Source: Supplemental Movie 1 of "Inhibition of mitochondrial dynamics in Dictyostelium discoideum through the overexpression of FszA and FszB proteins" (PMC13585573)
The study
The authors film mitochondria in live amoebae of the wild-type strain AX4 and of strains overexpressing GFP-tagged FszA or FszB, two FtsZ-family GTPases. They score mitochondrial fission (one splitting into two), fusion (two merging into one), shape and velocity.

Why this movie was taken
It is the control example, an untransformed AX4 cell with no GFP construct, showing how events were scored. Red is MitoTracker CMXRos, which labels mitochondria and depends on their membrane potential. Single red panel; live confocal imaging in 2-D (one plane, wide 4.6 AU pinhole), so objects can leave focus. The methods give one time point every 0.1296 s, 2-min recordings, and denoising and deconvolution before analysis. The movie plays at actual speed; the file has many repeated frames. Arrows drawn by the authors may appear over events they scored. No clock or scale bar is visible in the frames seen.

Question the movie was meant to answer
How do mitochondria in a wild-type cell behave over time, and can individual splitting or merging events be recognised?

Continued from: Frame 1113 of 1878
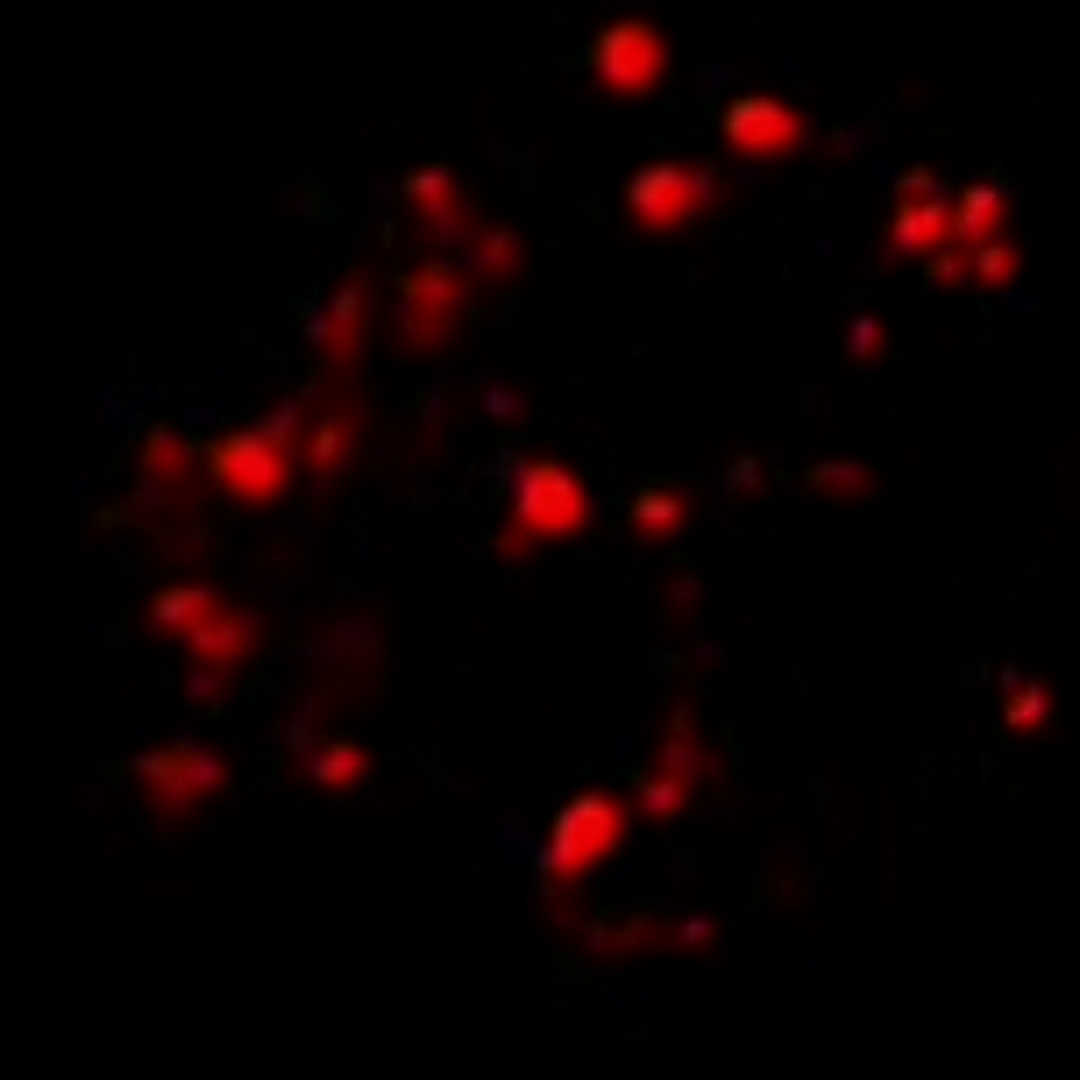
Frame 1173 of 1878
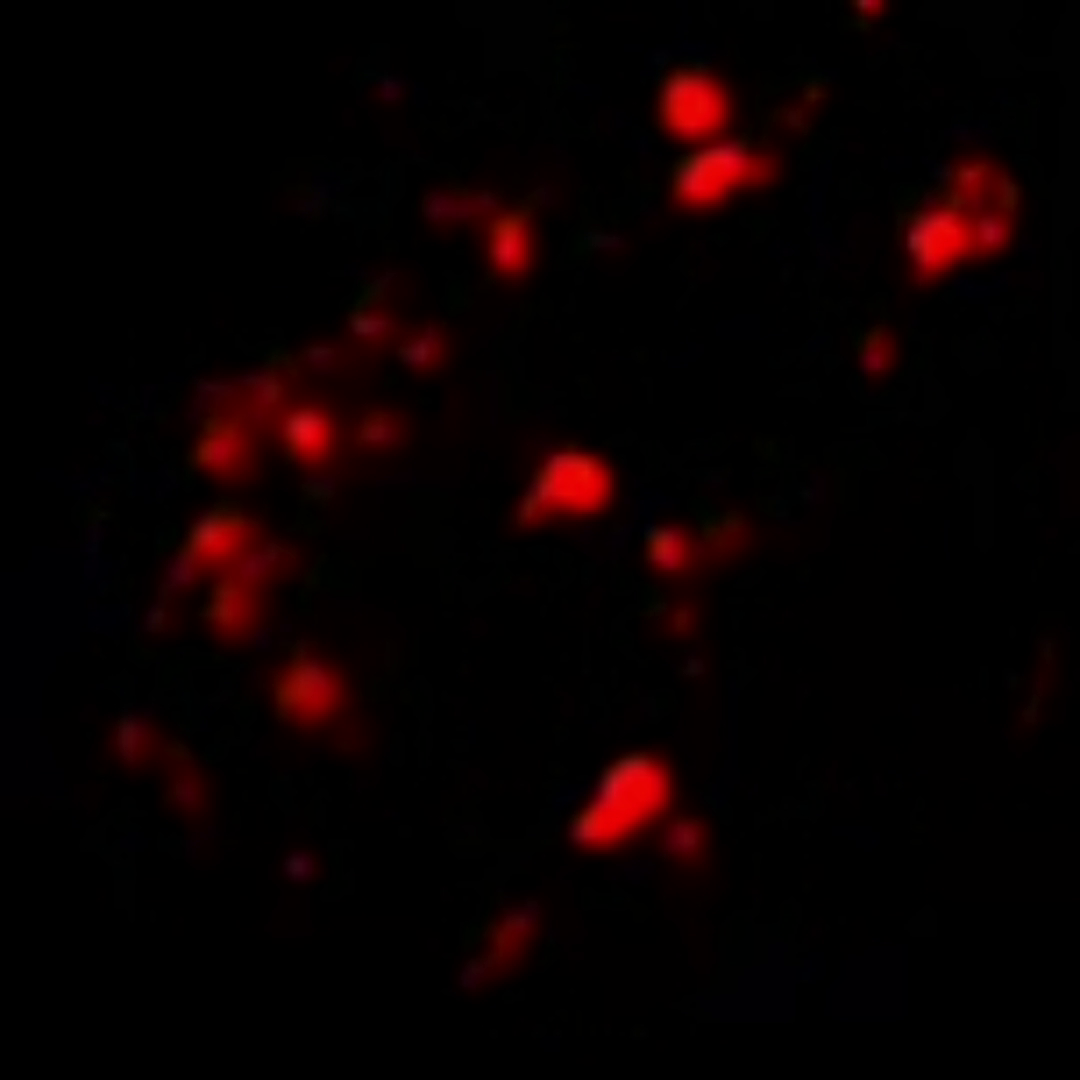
Neighbouring mitochondria beneath the large upper sphere now make a fusion candidate. Two separate bodies approach, form one thin, bent strand, then shorten through a two-lobed shape into an oval with a small side bump. Membrane joining followed by recoil would fit, but the lobes never fully disappear, and a faint streak nearby could be one partner leaving focus.

In the lower cell, the tapered oval lengthens, pinches at a waist into two touching spheres, then becomes one compact, tapered body again. Constriction is therefore not enough to score division here: either fission did not finish, the halves rejoined, or two stacked mitochondria shifted. Its curved strand shortens into a separate dim body, probably detached by breakage or loss of contact.

At upper left, two dim mitochondria align into a bent strand that condenses into a brighter rod, another possible fusion, though the rod later shrinks beside a dim fragment. The central sphere's bump becomes a persistent tail without separating. The right-edge mitochondrion fades to a streak, probably by defocusing.

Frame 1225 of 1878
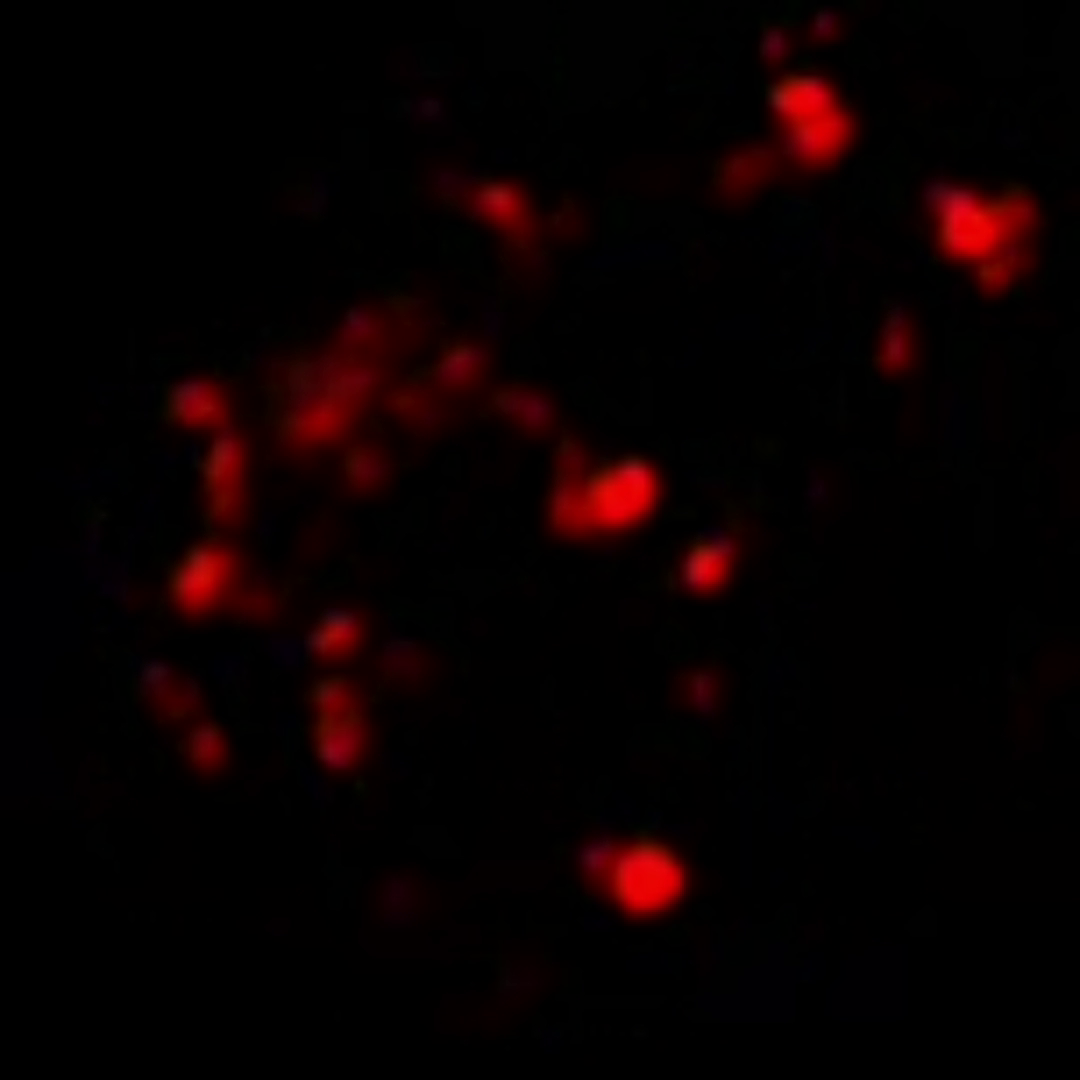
The population keeps stretching, recoiling and changing partners. The clearest separation is in the lower left, where a rounded mitochondrion dims into a narrow streak, becomes a beaded chain, then gives a small sphere apart from a two-lobed body. Fission along a drawn-out mitochondrion would fit, but continuity is weak at the dimmest stage and a faint neighbour lay alongside.

At the top, the large sphere and the oval beneath it move outward and join as a sphere with a trailing tail. They end as a bright two-lobed body beside a dim oval. Transient contact explains this as well as fusion and re-division.

The lower tapered mitochondrion shortens into a sphere with a dim bump, so its earlier waist led to recoil rather than division. Below it, a dim rod resolves into two bodies, another fission candidate until one changes position too abruptly to follow and both fade. The central mitochondrion becomes linked to a thin, curved strand that later breaks into a side lobe and a separate body, probably an aligned neighbour.

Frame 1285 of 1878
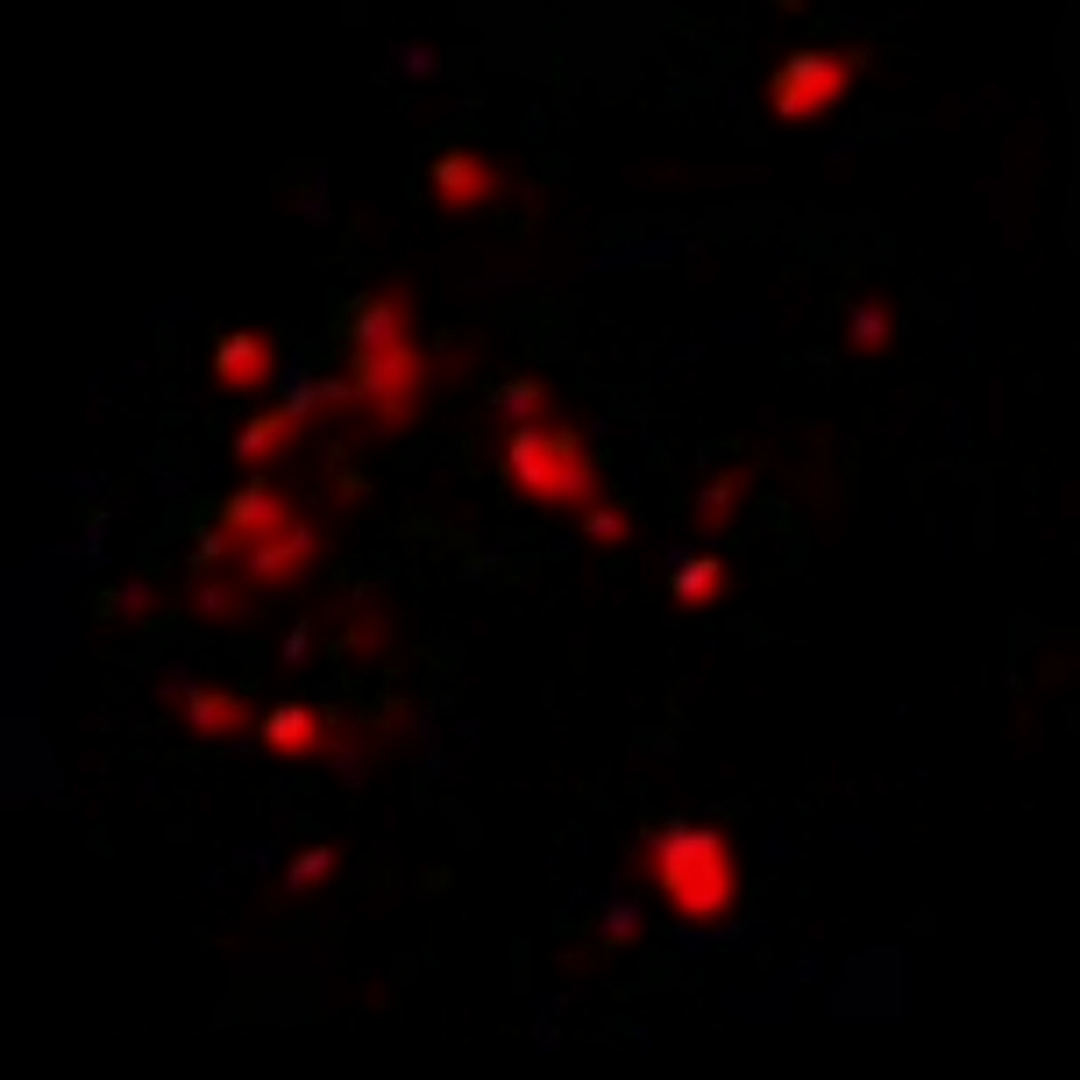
The central mitochondrion now gives the clearest fission candidate. Its side lobe swings beneath it, it becomes one tapered body, and a small sphere resolves at the narrow end. Scission of a drawn-out tip would explain this, but the two still touch, and the lobe may have been a separate neighbour throughout.

In the lower left, the two-lobed mitochondrion condenses into an oval, lines up with a dim mitochondrion as a curved strand, then resolves into a bright sphere beside a dimmer body. Brief end-to-end contact is likelier than fusion and re-division. The small sphere proposed earlier as its daughter dims nearby, leaving that fission candidate unproven.

At the top, the two-lobed body becomes a lasting single oval. One lobe dims first, so loss of focus or overlap is as plausible as fusion. The upper-right cluster shrinks and fades while other mitochondria stay bright, favouring defocus over a cell-wide fall in potential.

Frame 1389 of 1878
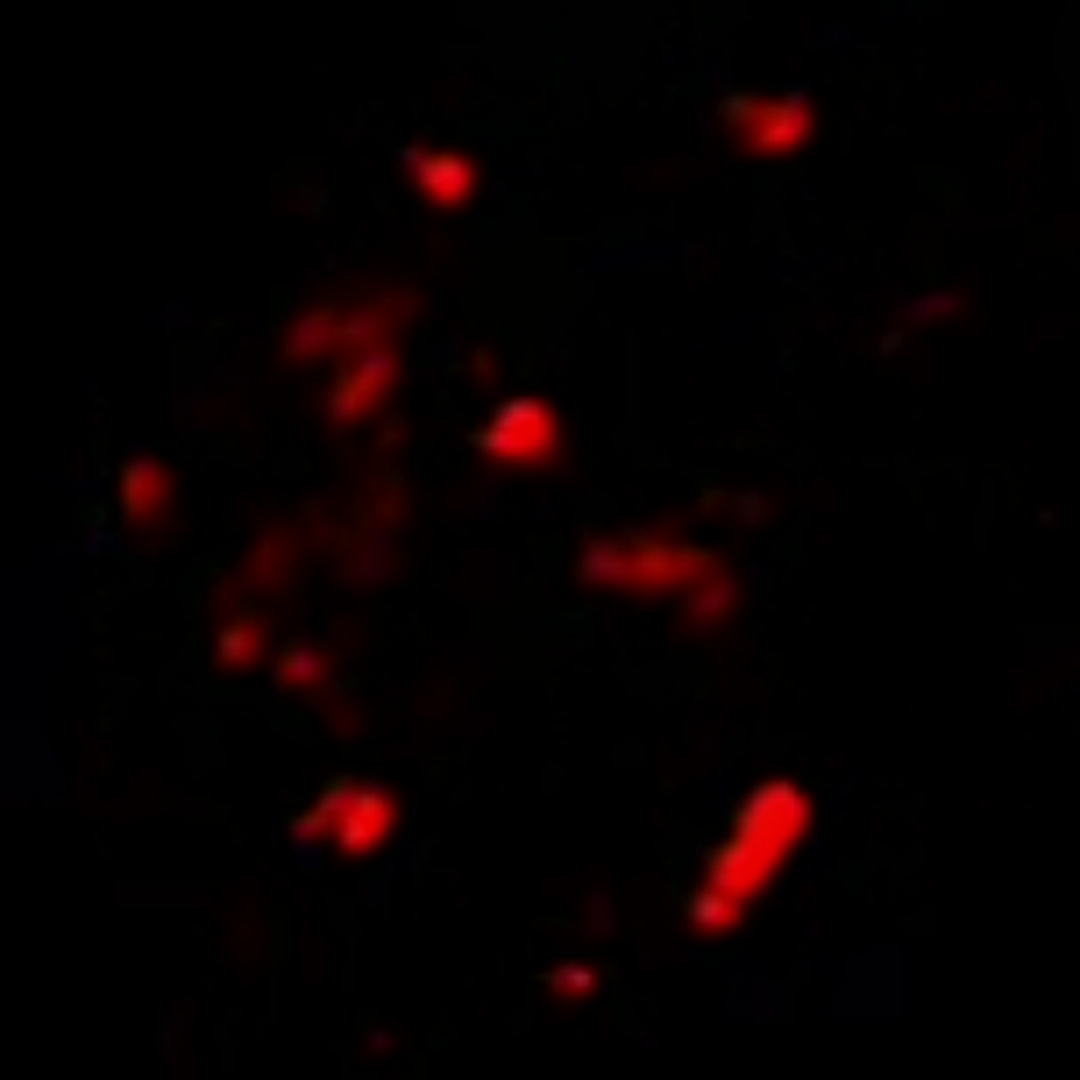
The large lower mitochondrion shows the biggest remodelling here: after staying a stout oval for most of the interval, it quickly lengthens into a thick rod with a small sphere at its narrower end. Pulling along a microtubule would explain the stretch, and the notch before the sphere makes a fission candidate, but the two still touch and a neighbour may have arrived. Earlier, a beaded strand linked this mitochondrion to a different small body, which then moved away; because that body began apart, transient contact is likelier than division.

The central mitochondrion rounds up, and its proposed daughter pulls slightly away before fading, so that fission remains unproven. To its right, a nearly stationary sphere becomes a dimmer, bent, lobed strand, probably by stretching or aligning with faint neighbours.

At lower left, two small mitochondria become one elongated body, round up, then separate again, favouring brief contact over lasting fusion. The upper sphere blurs into a chain and recovers, again reversible.

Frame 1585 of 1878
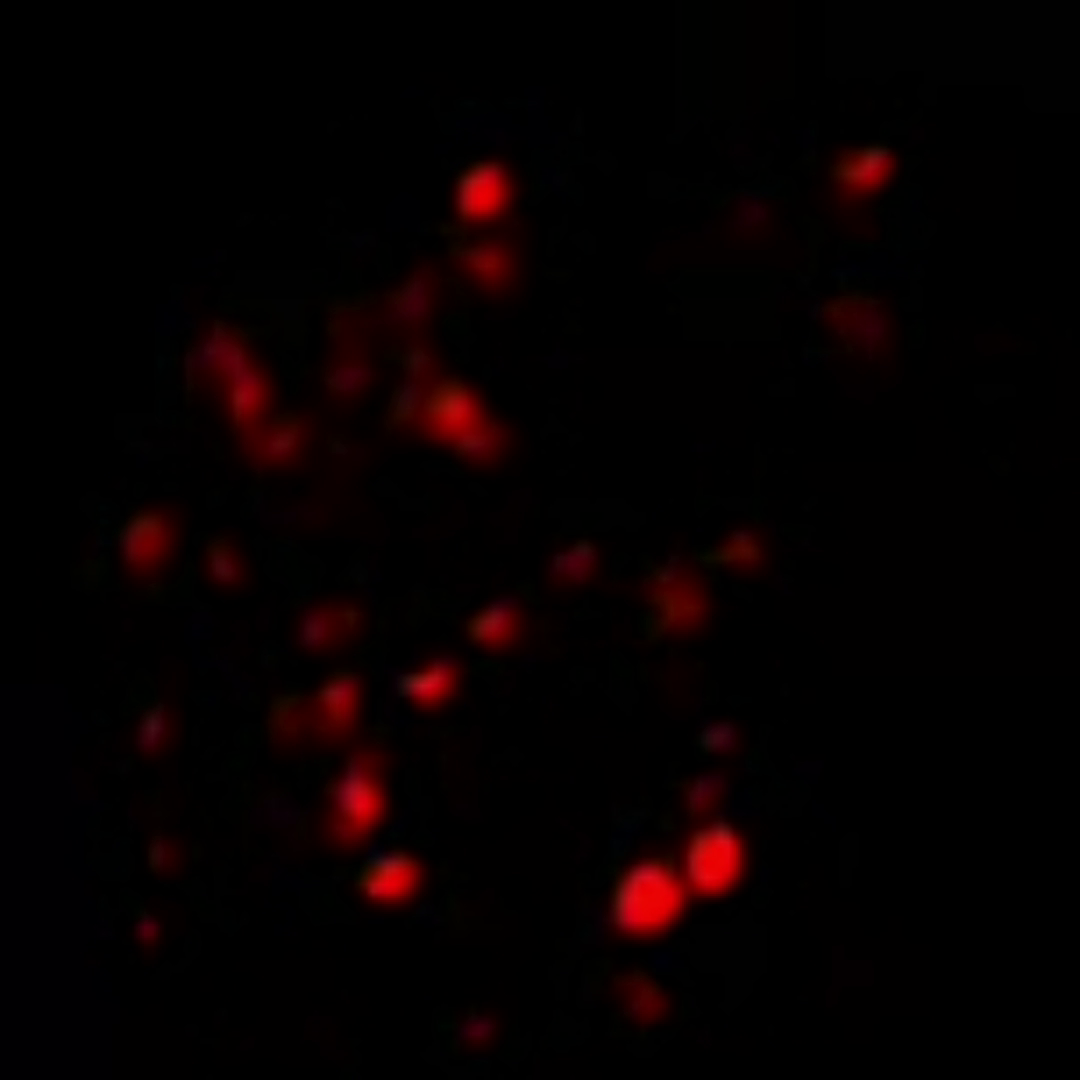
The large lower mitochondrion now gives one of the strongest division sequences so far. The small lobe at the end of its thick rod dims away without clearly separating, so that earlier candidate fails. The rest becomes two spheres of similar size, which overlap as one compact body, reappear while turning around each other, and finally show a clear gap. Scission fits, with the daughters perhaps held near each other by a tether or shared track. They soon touch again, so a pair stacked in depth remains possible.

Near mid-cell, a dim rod sharpens into a dumbbell with a thin bridge, then two equal mitochondria that stay apart and together keep the dumbbell's signal. This is another good fission candidate, although a dim spot beside the faint parent could have been a neighbour rising into focus. The bent strand to their right likewise opens into two bodies, but its earlier Y-shape favours aligned neighbours coming apart.

At lower left, the authors' arrow marks a fusion they scored: two neighbours meet, move together as one elongated body, and round up into a single bright sphere that persists until another dim streak reaches its far side. This is the best-supported merger here, though overlap in depth is not excluded. The central mitochondrion fades and returns lobed, favouring defocus over depolarisation.

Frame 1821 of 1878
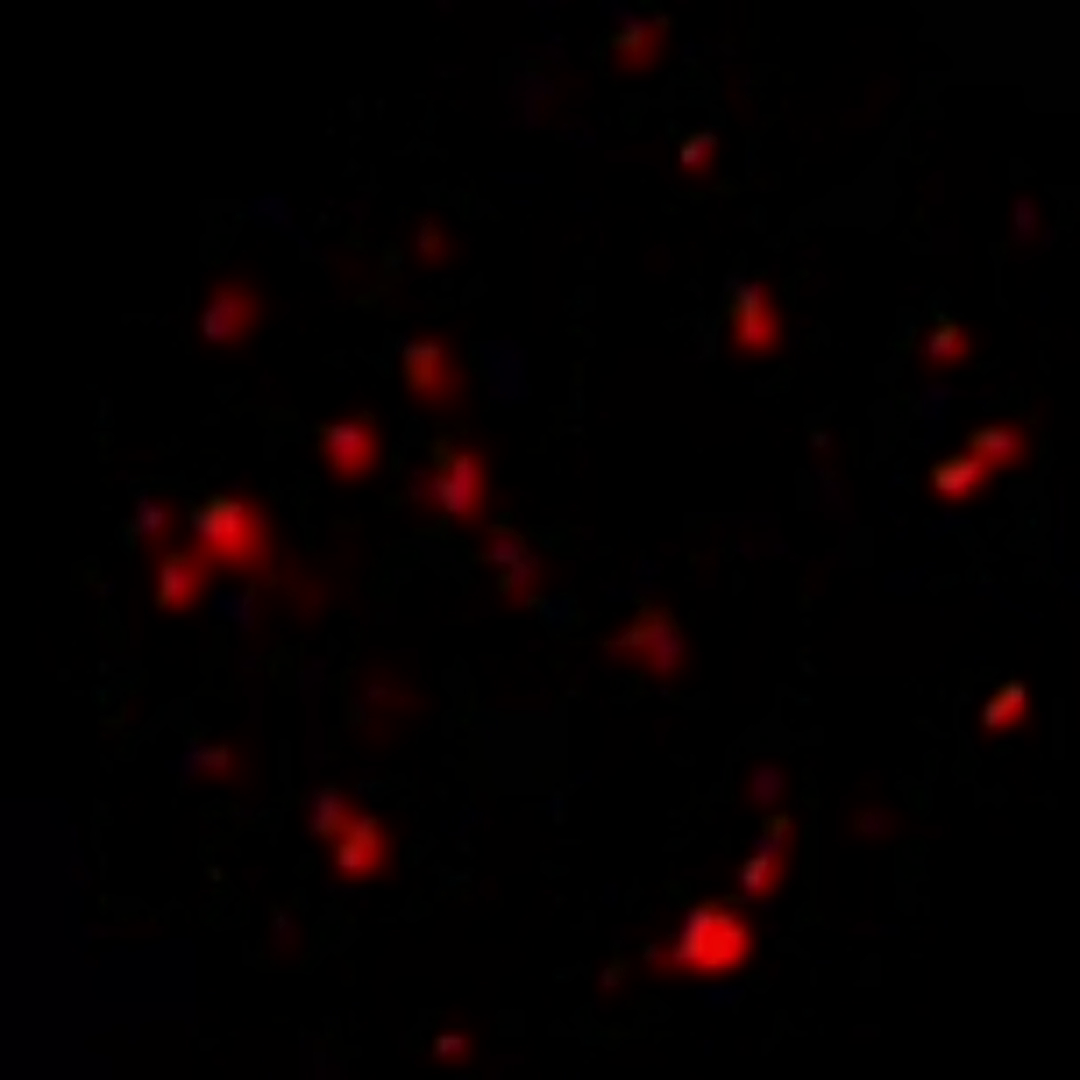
The lower division proposed earlier gains support: the smaller of the two spheres moves away from its large sister and shrinks to a dim, elongated body, leaving a gap. It then becomes untraceable among arriving neighbours, so stacked mitochondria parting is still possible. The large sphere stays round with a short tail, perhaps a tether or a dim neighbour.

At upper right, a single oval becomes a touching pair, then two bodies clearly apart, a good fission candidate until only one remains traceable. Two mitochondria lay near there beforehand, so brief contact could explain it.

In the lower left, neighbours gather into a thick rod that becomes funnel-shaped, lengthens, rounds up and turns two-lobed. Fusion with remodelling is possible, but the lobes leave it unproven. At upper left, a rod that formed from a haze gives way to separate bodies, ambiguous for the same reason.

More mitochondria now occupy the right side while the upper sphere moves outward, probably through transport, cell movement and changing focus.

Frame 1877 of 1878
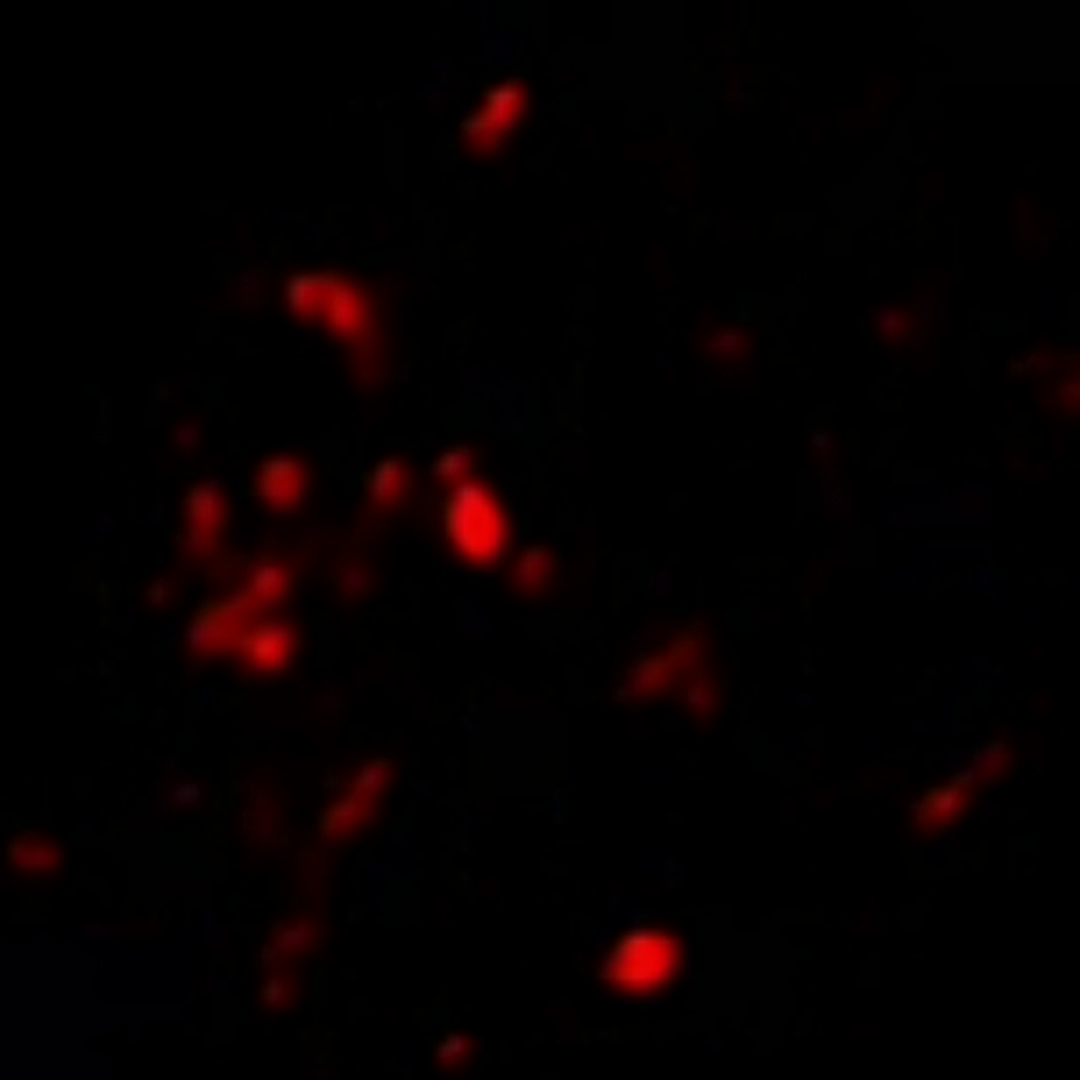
The mitochondria end the recording still exchanging partners, with one new fusion candidate. At upper left, two separate mitochondria approach, touch end to end and remain a bent rod with a dim tail. Persistence favours membrane joining, but visible lobes leave end-to-end contact possible. At the right edge, a touching pair shortens into one oval and then a rounder body, but a dim side lobe soon shows again and stays until the body nears the edge of the field and moves out of view. One partner sliding partly behind the other explains this better than fusion.

The left group packs into a bright, tapered body, then opens into a lobed rod and a small sphere, more like stacked mitochondria parting than fusion and re-division. The lower-left two-lobed mitochondrion thins into a beaded strand, then a dim rod, leaving its earlier fusion unproven. The mid-cell oval brightens, probably by entering focus.

Overall, this AX4 cell's mitochondria remain largely separate and highly mobile. Splitting and merging can be recognised as candidates, but in one plane reversible contact and defocus imitate both.

